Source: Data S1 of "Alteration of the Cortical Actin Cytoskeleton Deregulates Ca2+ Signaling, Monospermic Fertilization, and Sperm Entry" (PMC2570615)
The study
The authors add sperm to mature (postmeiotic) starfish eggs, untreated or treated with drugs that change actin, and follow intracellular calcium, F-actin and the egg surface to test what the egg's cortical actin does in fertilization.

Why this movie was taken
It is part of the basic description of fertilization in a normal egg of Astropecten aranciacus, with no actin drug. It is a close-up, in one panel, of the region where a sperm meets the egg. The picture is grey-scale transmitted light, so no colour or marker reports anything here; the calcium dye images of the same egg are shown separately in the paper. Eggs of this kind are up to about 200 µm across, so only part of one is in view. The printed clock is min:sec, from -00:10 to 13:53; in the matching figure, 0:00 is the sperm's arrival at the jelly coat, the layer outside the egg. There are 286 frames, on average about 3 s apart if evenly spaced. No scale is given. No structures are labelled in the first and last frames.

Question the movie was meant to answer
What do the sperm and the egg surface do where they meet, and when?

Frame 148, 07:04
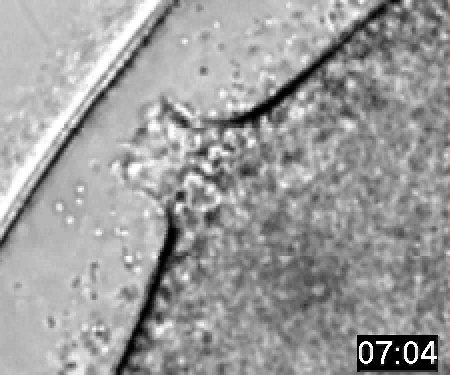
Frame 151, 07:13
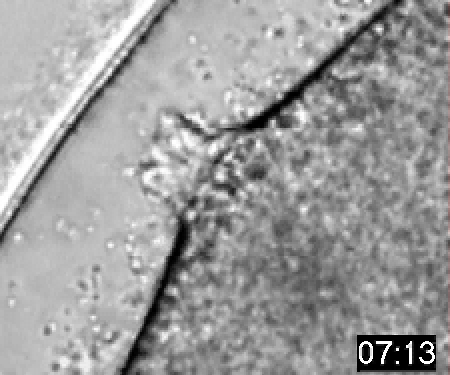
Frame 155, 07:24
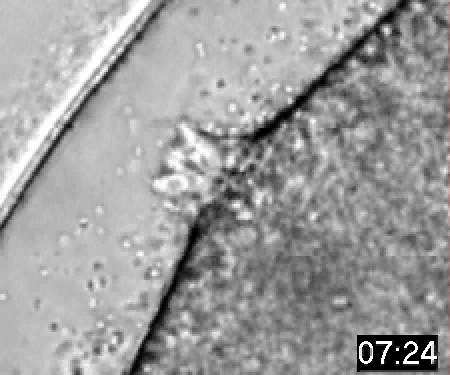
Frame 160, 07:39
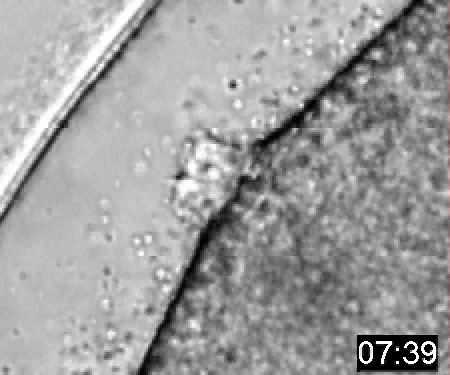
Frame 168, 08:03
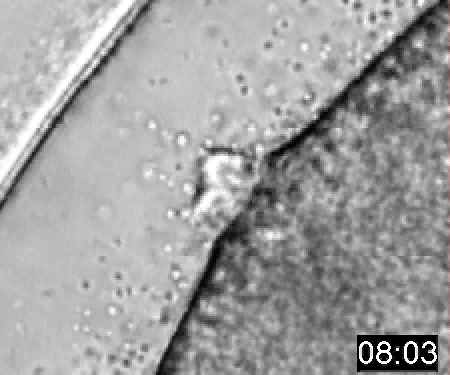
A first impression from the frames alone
Contact between cone and envelope breaks in about one frame and the egg recoils. Seen: the egg flanks stay concave, like a tent, up to 6:58. Between 6:58 and 7:01 the cone front jumps inward more than a head-width, the egg edge behind it starts inward too, and the steps shrink over about ten seconds. The break follows within about 15 s of the smudge crossing the envelope. Inference: the cone, the sperm or a leftover membrane-envelope adhesion carried real tension against the withdrawing egg, and passage of the sperm may have released it. Alternative: active cone retraction, or chance detachment unrelated to the sperm.

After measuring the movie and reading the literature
Egg and envelope spring apart after sperm contact
In one filmed starfish egg, when the bump of egg surface that takes in the sperm tore free of the rising egg coat, the egg sprang inward and the coat sprang outward in the same three seconds, as if the two had been pulling on each other.

First the limits. This is one break in one normal egg. No cut, drug, faster film or labelled sperm could be tried, and no second normal egg was available. The only other movie, a heparin-injected egg, is not a usable control: its cone thins to a thread whose tip stays close under the envelope to the end, so I cannot say that it broke. An earlier draft read it as parting without recoil; I withdraw that.

As a starfish egg takes in its sperm, the vitelline layer lifts away, but at the entry site the fertilization cone stays stuck to it. Contact persists at 06:58 and is gone at 07:01, the largest single-frame change in the film. The cone then moves inward 19, 12, 9 and 5 px in successive frames after near stillness. The flanks step inward 4-13 px, most near the cone, and decay over 3-5.5 s onto a steady drift. In depth the step falls from 19 px at the cone to 2.4 px in far yolk, so it is mostly local and not a shift of the whole egg.

In the same frame the envelope springs outward, 7 px at the contact and about 3 px farther off, against its usual 0.9 px, relaxing over 3.5-6 s. Opposite motion of the two ends rules out a stage shift and is what release of a stretched link predicts. For this egg I hold tension across the contact as well supported. Its source is untested: rising envelope, cortical actin and earlier active pulling all remain.

Some measurements do not fit neatly. About 9 s before, the yolk shifted by 2-4 px, as much as the cone, with no envelope jump, while the lower cone rim began to come away. That is either partial peeling or an unrelated egg movement. Inward drift also stays at about 2.2 px per frame after the recoil, having been near zero before.

The sperm link is suggestive only. The marked head is last seen at 06:28 and an unlabelled smudge seems to cross the envelope 10-25 s before the break. Order in one event cannot tell trigger from coincidence.

The source paper already reports the detachment, the membrane 'retracting behind the sperm' at 7:01, and an 'elastic force' of the detaching cone. Beyond it, and beyond the papers reached, only the kinetics, the grading and the envelope's rebound are left. This quantifies a reported event; it is not a new phenomenon.

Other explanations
1. Active cone retraction as the sole cause, about 8%. Against: fastest at once then decaying, and the envelope rebounds outward only at the break. Active pulling before the break could have supplied the load; untested.

2. Stage, focus or splice artefact, under 2%: egg and envelope move oppositely, clock continuous.

3. What triggered the break (add-on, cannot tell). Sperm passage, about 30%: the marked head is last seen in frame 136 (06:28), an unlabelled smudge lies in the envelope band at 137-143 and on its inner face by about 142-146, and the break follows within about 10-25 s; 1 event. Detachment permits entry (the paper's order), about 35%: the smudge seems across the envelope before the snap, which does not show it in cytoplasm. Chance failure under load, about 35%. The heparin egg does not decide among these: I first read its cone as parting without sperm passage, but the tip never clearly leaves the envelope.

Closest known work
Nearest: PMC2570615 (opened; source). Same egg and event, with detachment, retraction and 'elastic force' stated. Left as new: kinetics, the envelope's outward rebound and the grading with distance, in one egg.
PMC7158055 (passages): actin-made cone engulfs sperm, citing Kyozuka & Osanai 1988 and Schatten & Schatten 1980 (neither opened); no recoil in the passages read.
PMC2990714 (passages): actin spikes span the perivitelline space in A. aranciacus; no rupture or recoil in the passages read.
PMC10000582 (passages): cones and an acrosomal process looking like a tether; no recoil in the passages read.
Six searches, titles and openings only, gave no paper measuring cone-envelope recoil. The older, non-open literature was not reachable.

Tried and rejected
WITHDRAWN from my first draft: that the heparin cone parts without recoil, that sperm passage is therefore unnecessary for parting, and that heparin removes load. On re-viewing, the tip stays a few pixels under the envelope to frame 131 while the cone thins and lengthens, so a fine link may remain. Its envelope shows no outward jump (all steps within +0.5 to -1.5 px). An injected 3 px egg recoil stood above the largest raw step in only 2 of 3 columns (2.0 against 1.2 and 1.5; 2.56 against 2.63 in the third), so small recoils would be missed.

Softened: 'whole-egg translation' as a large part of the motion; the depth gradient leaves about 2.4 px common shift.

Rejected: cone-front tracker locked to a fixed offset from the envelope (its fit not used); progressive pre-break dimpling of the envelope (about 2 px, contaminated by the cone); rim tracks at s=10, 30, 70; a 5.3 px step in the heparin egg at x=90-98, unmatched in neighbouring columns.

